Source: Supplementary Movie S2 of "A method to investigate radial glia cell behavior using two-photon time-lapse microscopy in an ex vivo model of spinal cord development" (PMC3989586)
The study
The authors culture 400 µm transverse slices of embryonic rat (Sprague-Dawley) spinal cord, electroporate them with a plasmid to label radial glial cells, and image the living slices by two-photon microscopy for up to 7 days.

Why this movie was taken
It is an example of long-term 4D imaging of labelled cells. The slice was transfected at embryonic day 14 with BLBP-GFP, in which a radial glia promoter drives GFP; only a fraction of cells is labelled. GFP is shown in greyscale, as a 3D rendering inside a box with a grid. The movie first shows a single timepoint, 125 h after electroporation, then a time-lapse with one complete z-stack about every 30 min, covering 10 h. The view of the box changes during the movie, so shifts of the whole scene may be due to the viewpoint. No clock is printed. Dorsal is toward the top and the pial (outer) surface toward the right. One grid square is 20 × 20 µm.

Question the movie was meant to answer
What do the labelled cells, their cell bodies and their processes do over several hours in the living slice?

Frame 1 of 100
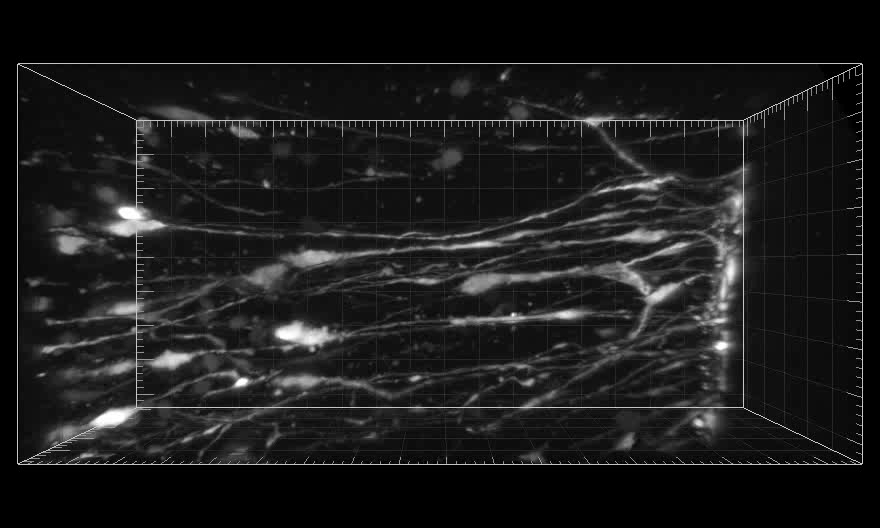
Radial glia are the progenitors and scaffold of the embryonic spinal cord: each classically keeps its cell body near the central canal and sends a long basal process to the pia, where its endfoot helps form the outer limiting layer of the cord. From other work, they produce neurons first and glia later, and many eventually detach from the ventricle, move outward and become astrocytes. Here the BLBP promoter drives GFP that fills the labelled cells, but because GFP persists, a bright cell may be a radial glial cell or its recent descendant.

At 125 h in culture, roughly equivalent to E19, the slice still holds an ordered radial scaffold. Long, nearly parallel processes run toward the pia, where a bright, beaded band probably represents crowded endfeet. Many elongated somata lie along these fibres, well inside the tissue, which suggests cells that have left the ventricular zone, though one image cannot show movement. Near the pia, one cell has several thick branches rather than a single radial process, perhaps an early astrocyte-like form, although overlapping cells could mimic this. The rounded spots may be debris or cells seen out of depth. The time-lapse will test which somata travel and which processes extend, retract or stay anchored.

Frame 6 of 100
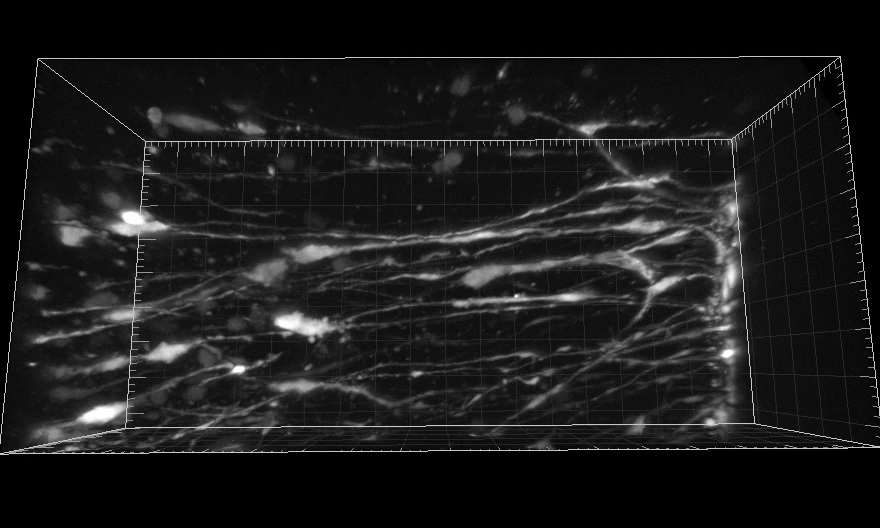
The cells have not changed here: this is still the single 125 h timepoint seen from a gradually tilting viewpoint, so the shifts between somata and fibres are parallax, not migration or process growth. No soma travels along its fibre independently of the view, and no process visibly extends or retracts.

The tilt does help with the anatomy. The long process leaving the bright pair of somata farthest from the pia now separates more clearly into two closely running strands, so what looked like one radial fibre is probably two, lying at different depths. In developing cord, radial processes often run in such bundles, and migrating cells can use them as guides. The branched cell near the pia keeps its arms meeting at the same junction, which modestly favours real branching over chance overlap, though the tilt is too small to settle it. Motility and endfoot stability remain untested until the time-lapse begins.

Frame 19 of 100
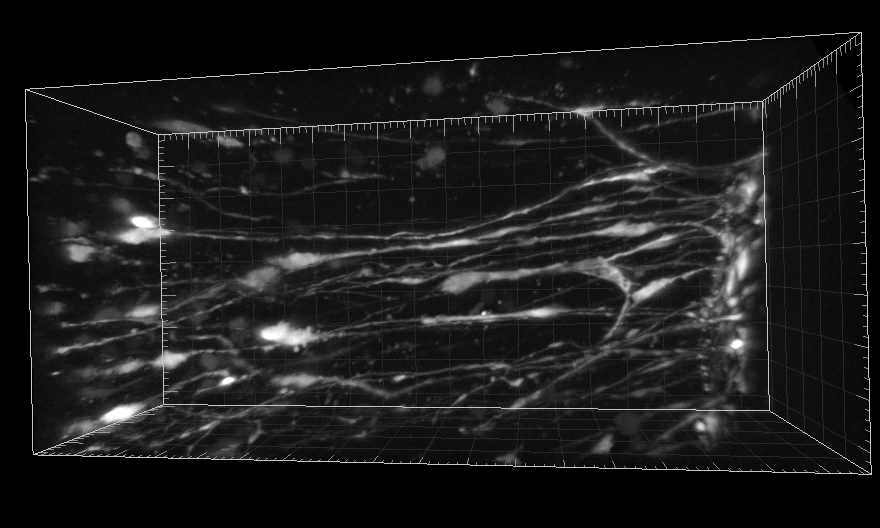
The cells themselves still show no change: every soma, fibre and branch moves with the turning box, so this remains the single 125 h snapshot, and nothing here counts as migration or process growth.

The larger rotation does clarify how the cells are arranged. The bright pair farthest from the pia now looks like two somata. The dimmer, tapered one appears to give rise to the radial process, while the compact bright one beside it has no clear process of its own. They could be sisters or chance neighbours, and a still image cannot tell. The two strands leaving them nearly overlap again, as expected if they lie at different depths.

At the pia, the band opens into separate elongated bright pieces spread through depth, consistent with endfeet of many fibres tiling the surface, though flattened cells there could contribute. The branched cell's arms still meet at one junction, strengthening the case for real branching. It appears continuous with a soma further in, so it may be a radial cell with a forked basal process rather than an astrocyte-like form.

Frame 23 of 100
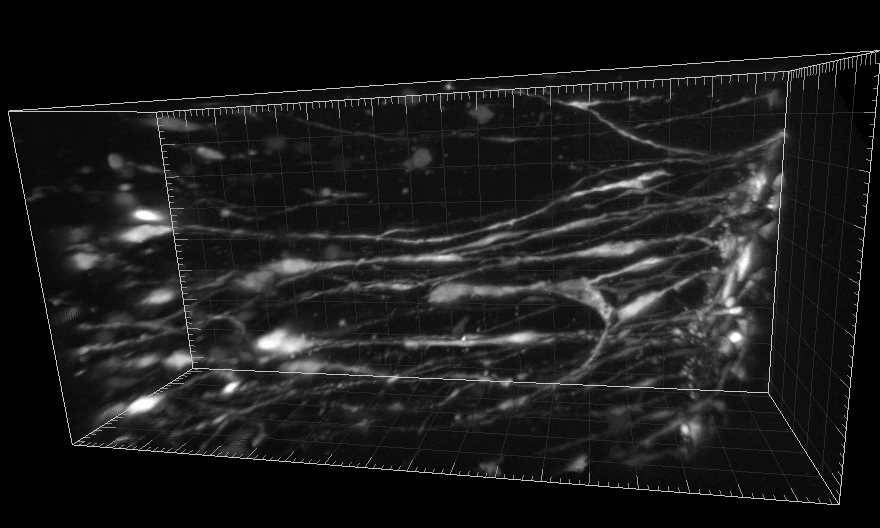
The labelled cells have not changed: somata, fibres and pial pieces all turn together with the box, so this is still the 125 h snapshot, and migration and process growth remain untested.

The new angle does clarify the forked cell near the pia. Its rounded inner soma joins a thick process that widens into a triangular expansion, from which a thin arm curves away from the direct route to the pia. The bright spindle on the pial side of the bend now shows a slight gap from that arm, so, correcting my earlier reading that all the arms meet at one junction, this spindle is probably a neighbouring cell lying close by. The widening and the curved arm still look continuous with the inner soma, favouring a radial cell with a remodelled leading or basal process. Small dark gaps in the bend could be GFP-excluding vacuoles or spaces between overlapping strands; the time-lapse should show whether this region is actively remodelling or stable.

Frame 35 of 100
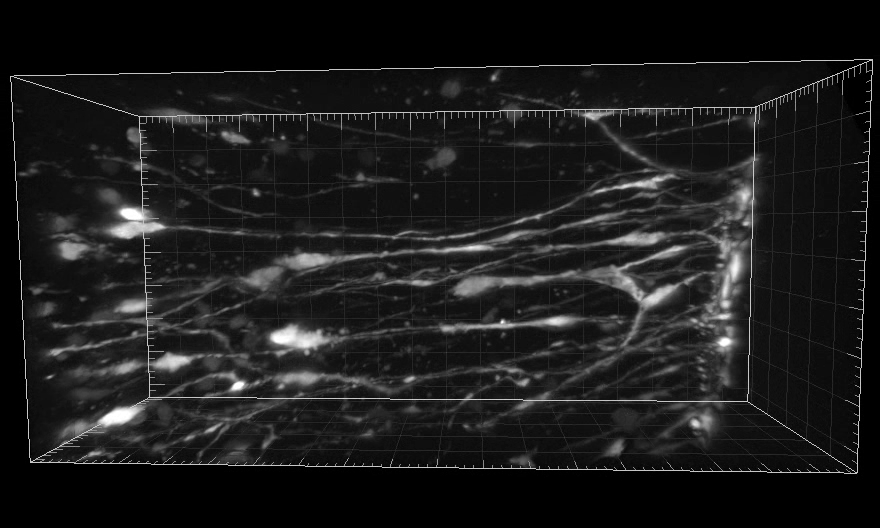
The cells show no change of their own here. The box swings back toward a face-on view and every soma, fibre and fork follows it, so this is still the 125 h snapshot and says nothing yet about motility.

The return view does support two earlier readings. The spindle cell beside the fork appears to touch the bend again, having looked separate from the oblique angle. Contact that depends on viewpoint fits a neighbouring cell at another depth rather than a third arm, while the widened process and its curved arm stay continuous at every angle. The pial pieces close up into a narrow band when seen nearly edge-on, as expected if endfeet, perhaps with some flattened cells, lie in a thin sheet at the cord surface.

Below the forked cell, a slender spindle-shaped swelling has processes on both its inner and pial sides. This is probably a bipolar soma displaced from the ventricle, and a useful one to follow for movement along the radial axis.

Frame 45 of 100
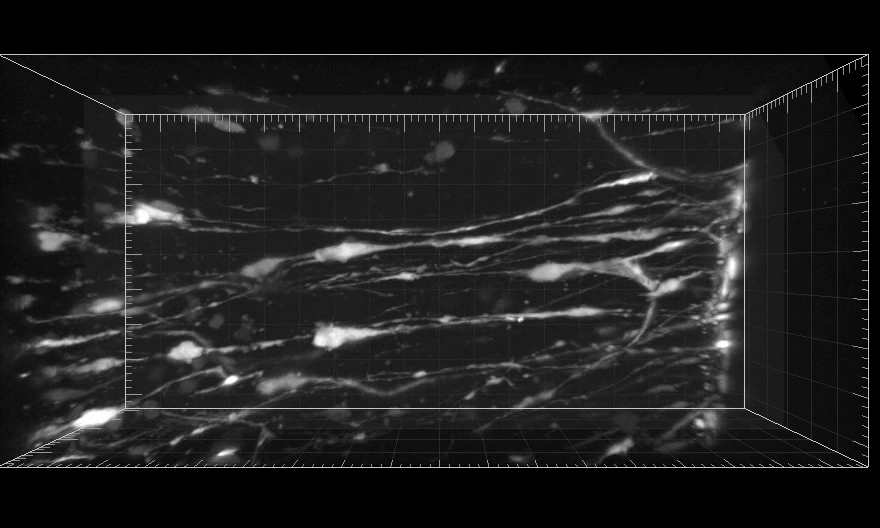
The time-lapse has now begun, and several somata are moving toward the pia. The viewpoint also shifts, but neighbouring cells move by different amounts, so this is real motility. The forked cell's soma has closed much of the gap to its fork, roughly one to two grid squares, while the fork shifts far less and the pial band holds its place. The bright upper soma has pulled ahead of the dim one behind it, which barely moved.

This fits somal translocation: the soma advances inside its own pially directed process, which shortens ahead of it. In other migrating neural cells, microtubules and actomyosin drive such nuclear movement; that is only probable here. Interkinetic nuclear migration seems less likely so far from the ventricle.

The large bright soma rounds up as it advances, then tapers pialward again and slows, suggesting stepwise movement. No division is evident. The compact cell of the innermost pair also moves pialward and now overlaps its neighbour, so they are not fixed together.

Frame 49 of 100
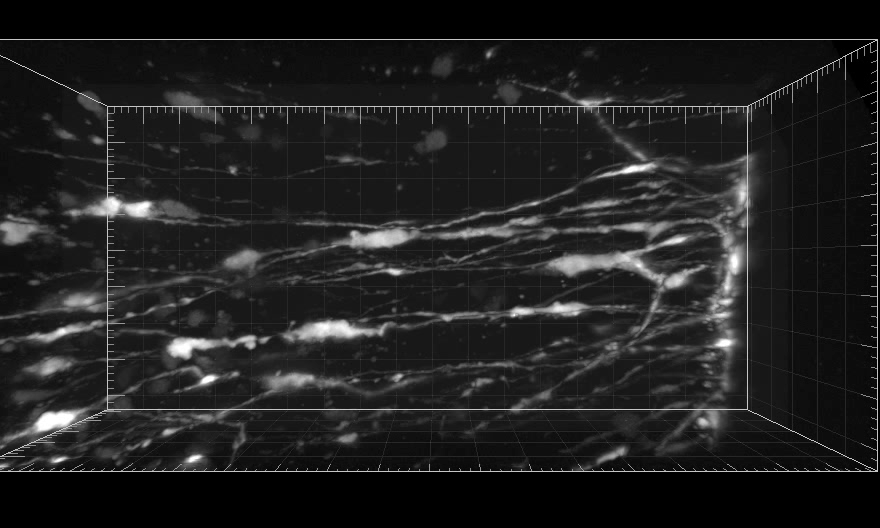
The somata advance in turns rather than together. The upper bright soma covers roughly one more grid square toward the pia while the dim cell behind it stays put, and the forked cell's soma now merges into its branch point with the curved arm still in place. This supports translocation into an existing process.

The large bright soma makes little net progress but stretches, and the process just ahead of it becomes thick and wavy. The cell inward of it on nearly the same track holds its place, then abruptly sends a thick, beaded bulge forward. In migrating cortical neurons, a swelling forms at the base of the leading process, and the nucleus then elongates and enters it (PMC5532600). These may be similar loading phases, although GFP does not show the nucleus.

In the innermost group, a dim oval soma slides out pialward from behind the bright cell, which now appears as two bright bodies. A hidden neighbour or a constricted soma explains this as well as division would.

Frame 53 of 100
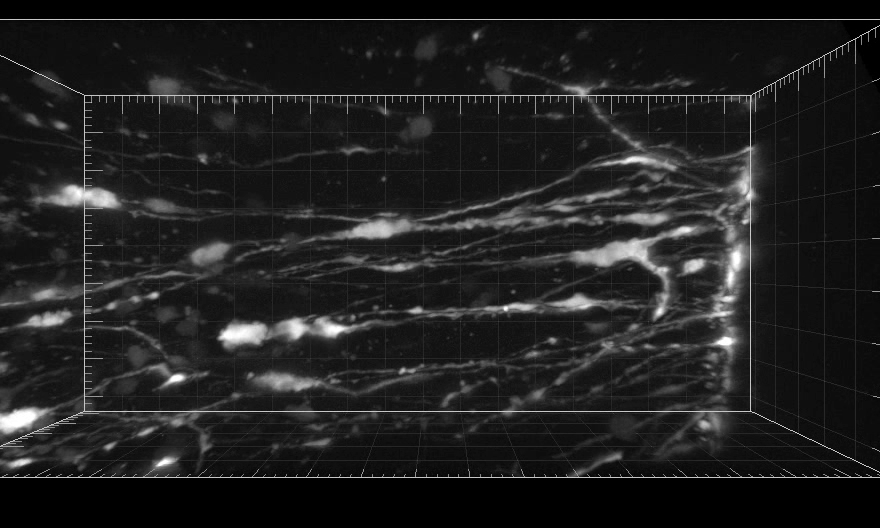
The trailing cell behind the large bright soma now completes the jump it seemed to be preparing. Its bulky rear drew up into a ragged, compact body and then into a smoother soma nearly two grid squares closer to the pia, probably within about an hour, and the beaded link ahead of it largely disappeared. This supports a swelling-then-translocation cycle, probably with contraction behind the nucleus. The large soma ahead hardly advances but narrows into lobes, so the two nearly touch because the follower caught up; squeezing is more likely than division.

The forked cell's soma moves about one more square and fills the branch point. The curved arm becomes shorter, thicker and blunt-ended, suggesting retraction, while a branch toward the pia remains. The spindle beside the arm pulls away from the bend, loses its thin pialward process and rounds up, so it is a separate cell that is changing shape in its own right.

In the innermost group, the two bright bodies merge again into one lobed mass, weakening the case for division. The upper bright soma slows and the pial band stays in place.

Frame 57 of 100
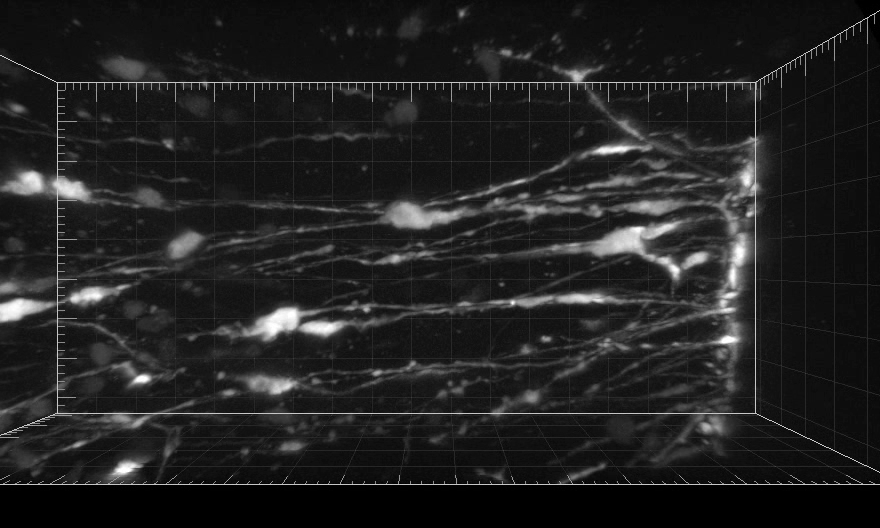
The somata keep advancing in steps, now over about an hour, with the sharpest change in the innermost tissue. Deep to the dim upper soma, a ragged body and the beads ahead of it became one thick, bright strand, which then resolved into a spindle soma nearly two grid squares further toward the pia and a brighter tapered soma behind it. This probably reflects one cell jumping while another arrives on the same track; condensation of the beaded process, or division, remains possible. The innermost lobed mass separates into two bodies again, as two neighbouring cells would.

The follower of the large bright soma moves about one and a half squares, then pauses alongside its slender neighbour, trailing a wispy tail. That suggests its rear process thins and is drawn in after the soma. The upper bright soma gains a little over one square and rounds up behind a thick leading process, while the dim cells stay put.

The forked cell's soma creeps forward and becomes compact as its curved arm shortens and straightens. This strengthens the case for retraction, while the pialward branch persists, perhaps selecting one route. The pial band remains stable.

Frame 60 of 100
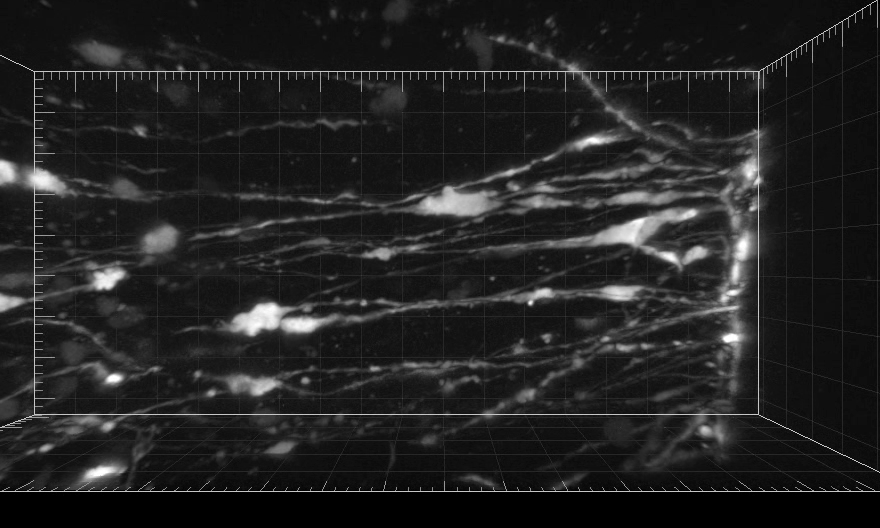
The somata again advance in turns, and almost all the change falls in a single step, probably about 30 min. The upper bright soma jumps roughly 20-30 µm toward the pia, flowing from a rounded body into an elongated one that occupies its formerly thick leading process. This strengthens the sequence of process swelling followed by translocation.

Deep in the tissue, the innermost spindle soma advances about one square and draws up into a compact, knobbly body, with a thin strand still running back toward the tapered soma behind. Its ragged outline resembles the earlier follower's during its jump, so it probably reflects cortical contraction, although blebbing from stress is possible. The large follower remains paused as its wispy tail thins, consistent with trailing-process withdrawal.

The forked cell's soma holds its place but tapers into a longer, thicker pialward branch. Its other arm slims but persists, weakening my case for simple retraction; the cell may be redistributing material between branches. Movement in the opposite direction also appears: the long fibre above the upper soma draws its bright pialward end inward by about half a square, leaving the crossing process it had reached. This is probably the start of a retraction. The pial band remains stable.

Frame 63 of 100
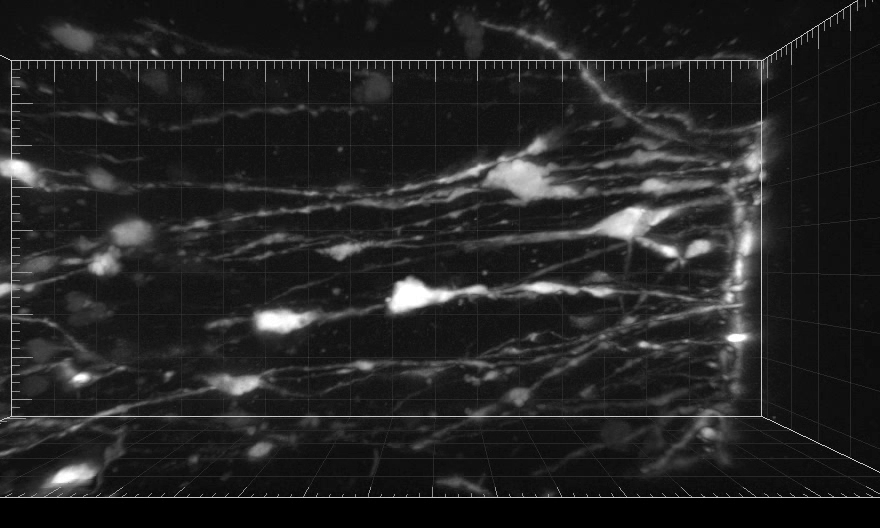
The large follower ends its pause and probably overtakes its slender neighbour. One lobe first advances along the adjacent strand until the two bodies lie side by side. In the next step, probably about 30 min, one soma appears roughly three grid squares nearer the pia, blunt behind with a thick leading process, while a smaller body stays near the neighbour's old place. Both bodies were present beforehand, so separation explains this better than division, though the neighbour could be the one that jumped.

The upper bright soma first contracts into a knobbly mass, gaining about half a square, then moves farther and stretches forward. This order fits rear or cortical contraction helping drive the soma.

Not everything moves pialward: the bright end of the long fibre above it keeps withdrawing, by about one and a half squares (roughly 30 µm) over the two steps, first as a frayed tip and then as a small knob. With this inward movement continuing from the last step, process retraction is the likeliest reading. The forked soma stays put while its pialward branch shortens and splits, so its route remains unsettled. Most deeper somata hold still.

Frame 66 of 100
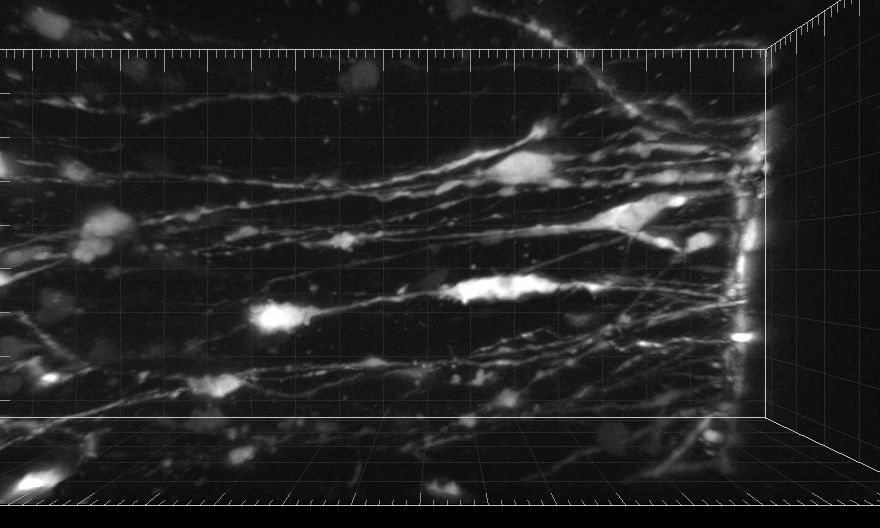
The soma that took the lead last time jumps again, its centre moving roughly two grid squares toward the pia in a single step, probably about 30 min. It turns from a blunt, rear-heavy body into a long, ragged one and takes up much of the swollen process that lay ahead of it, repeating the swelling-then-translocation pattern. The frayed rear edge fits contraction behind the nucleus. A dimmer oval inside it might be the nucleus, but GFP alone cannot show that.

The smaller body behind rounds up and loses its wispy tail with little advance, so tail withdrawal need not coincide with a jump.

The forked cell's soma now leans into its pialward branch, whose two prongs have become one thick, blunt arm. The cell may be favouring that route, though the other arm persists.

The upper bright soma smooths into an oval and pauses. The frayed swelling above it stays put as a distinct knob, resembling a growth cone and weakening my reading of steady retraction. The pial band holds.

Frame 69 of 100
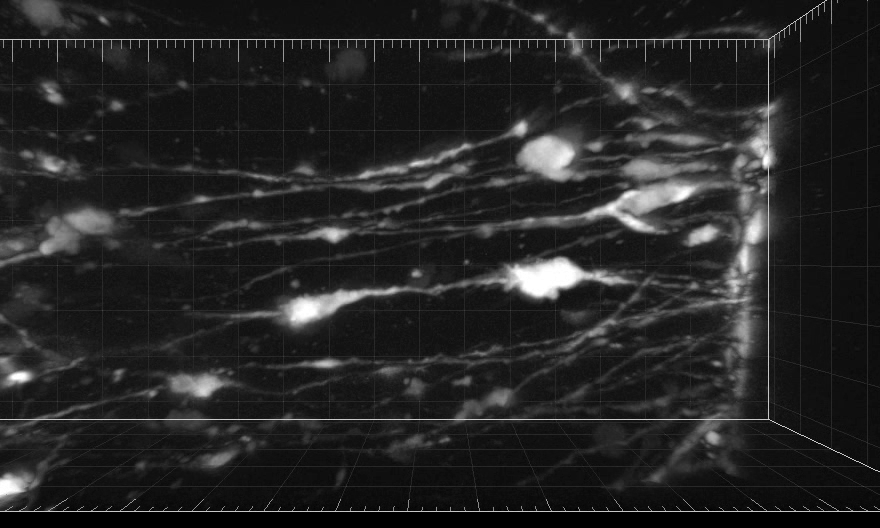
The forked cell now seems to have committed to a route. Its soma has moved past the branch point into the pialward arm and elongates there, while the other arm shortens to a blunt stub below it, ending short of the neighbouring spindle. The soma, and probably its nucleus, takes one branch as the loser withdraws, which revives my retraction reading.

The lead bright soma follows its jump with consolidation over two steps, probably about an hour. Its front becomes bulky first, leaving a ragged tail, then the tail is gathered into a compact, spiky-backed body about one square further on. Contraction at the rear is likely. The follower holds at first, then advances and fills a thicker leading process.

The upper bright soma behaves differently: it swells into a knobbly sphere, with beads along the nearby fibres, then smooths with little advance. Mitotic rounding is now possible, as is blebbing from stress, but no division shows. The thin process and bright endfoot that vanish at the pia may reflect changed depth coverage, since a deeper cell disappears too.

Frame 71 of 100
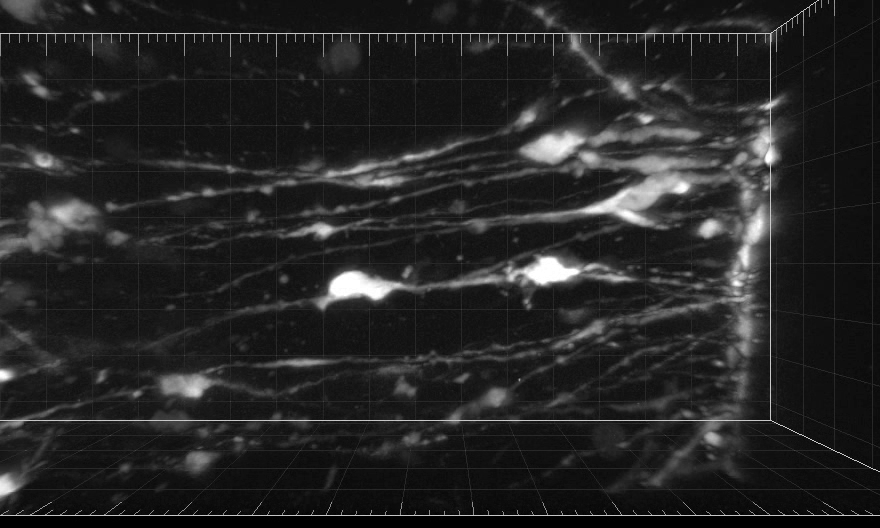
The follower completes the second half of its cycle. In one step, probably about 30 min, its soma moves a little over one grid square toward the pia into the process it had thickened beforehand. It becomes a compact, lobed body, with a thin trailing process attached at a small foot and only a slender link ahead. This again fits swelling followed by translocation, with cytoplasm, and probably the nucleus, drawn forward.

The lead soma barely advances, so the gap narrows. It shrinks to a smaller, angular body, leaving wisps and beads where its ragged rear had been and a short frayed spur at its side. Retraction fibres or shed membrane are likely; early damage is possible, though its leading process persists.

The upper bright soma goes from a sphere to a tapered spindle without clear daughters, weakening my mitotic-rounding suggestion. An elongated body ahead becomes more prominent, perhaps a filling process or a neighbour. The forked cell stays in its chosen arm and its stub persists, so withdrawal has paused.

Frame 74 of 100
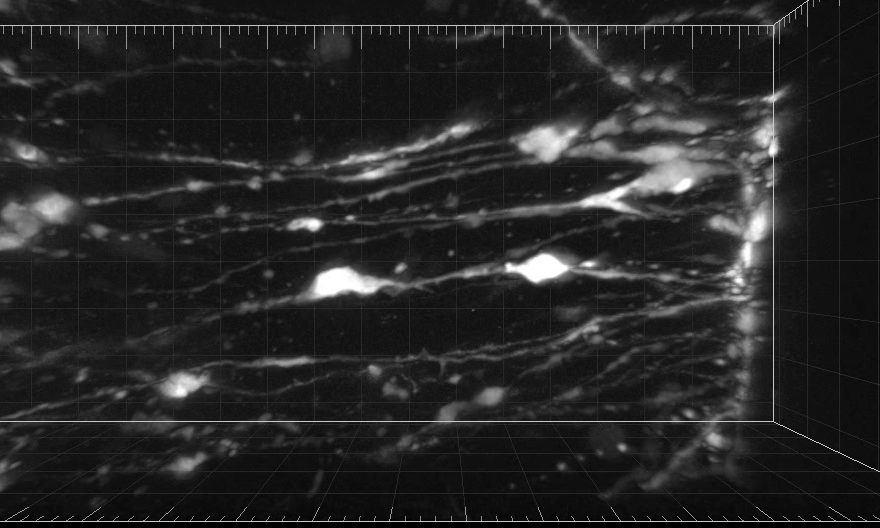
Both cells on the central track pause and reorganise after their jumps, in one step that probably spans about 30 min. The lead soma holds its distance from the pia while its wisps and side spur disappear, leaving a smooth spindle with a small rear knob and an intact leading process. It has probably resorbed or shed its retraction fibres, which weakens my early-damage suggestion. The follower draws its trailing foot into a broader tapered rear, and short spiky side processes appear at its front, perhaps exploratory filopodia.

The long fibre above the upper bright soma withdraws again: its end moves inward about one grid square and the shortened fibre looks thicker. This revives the retraction reading I had weakened, and fits a process pulling its contents back in steps. The upper soma turns knobbly again without advancing, so its shape changes are not sufficient for translocation.

Near the pia, the rounded body that becomes fan-shaped and meets the pial band lies where the spindle beside the fork had just been, so it is probably that cell, now spreading onto the outer surface. The forked cell broadens in its chosen arm and moves slightly farther along it; its stub persists.

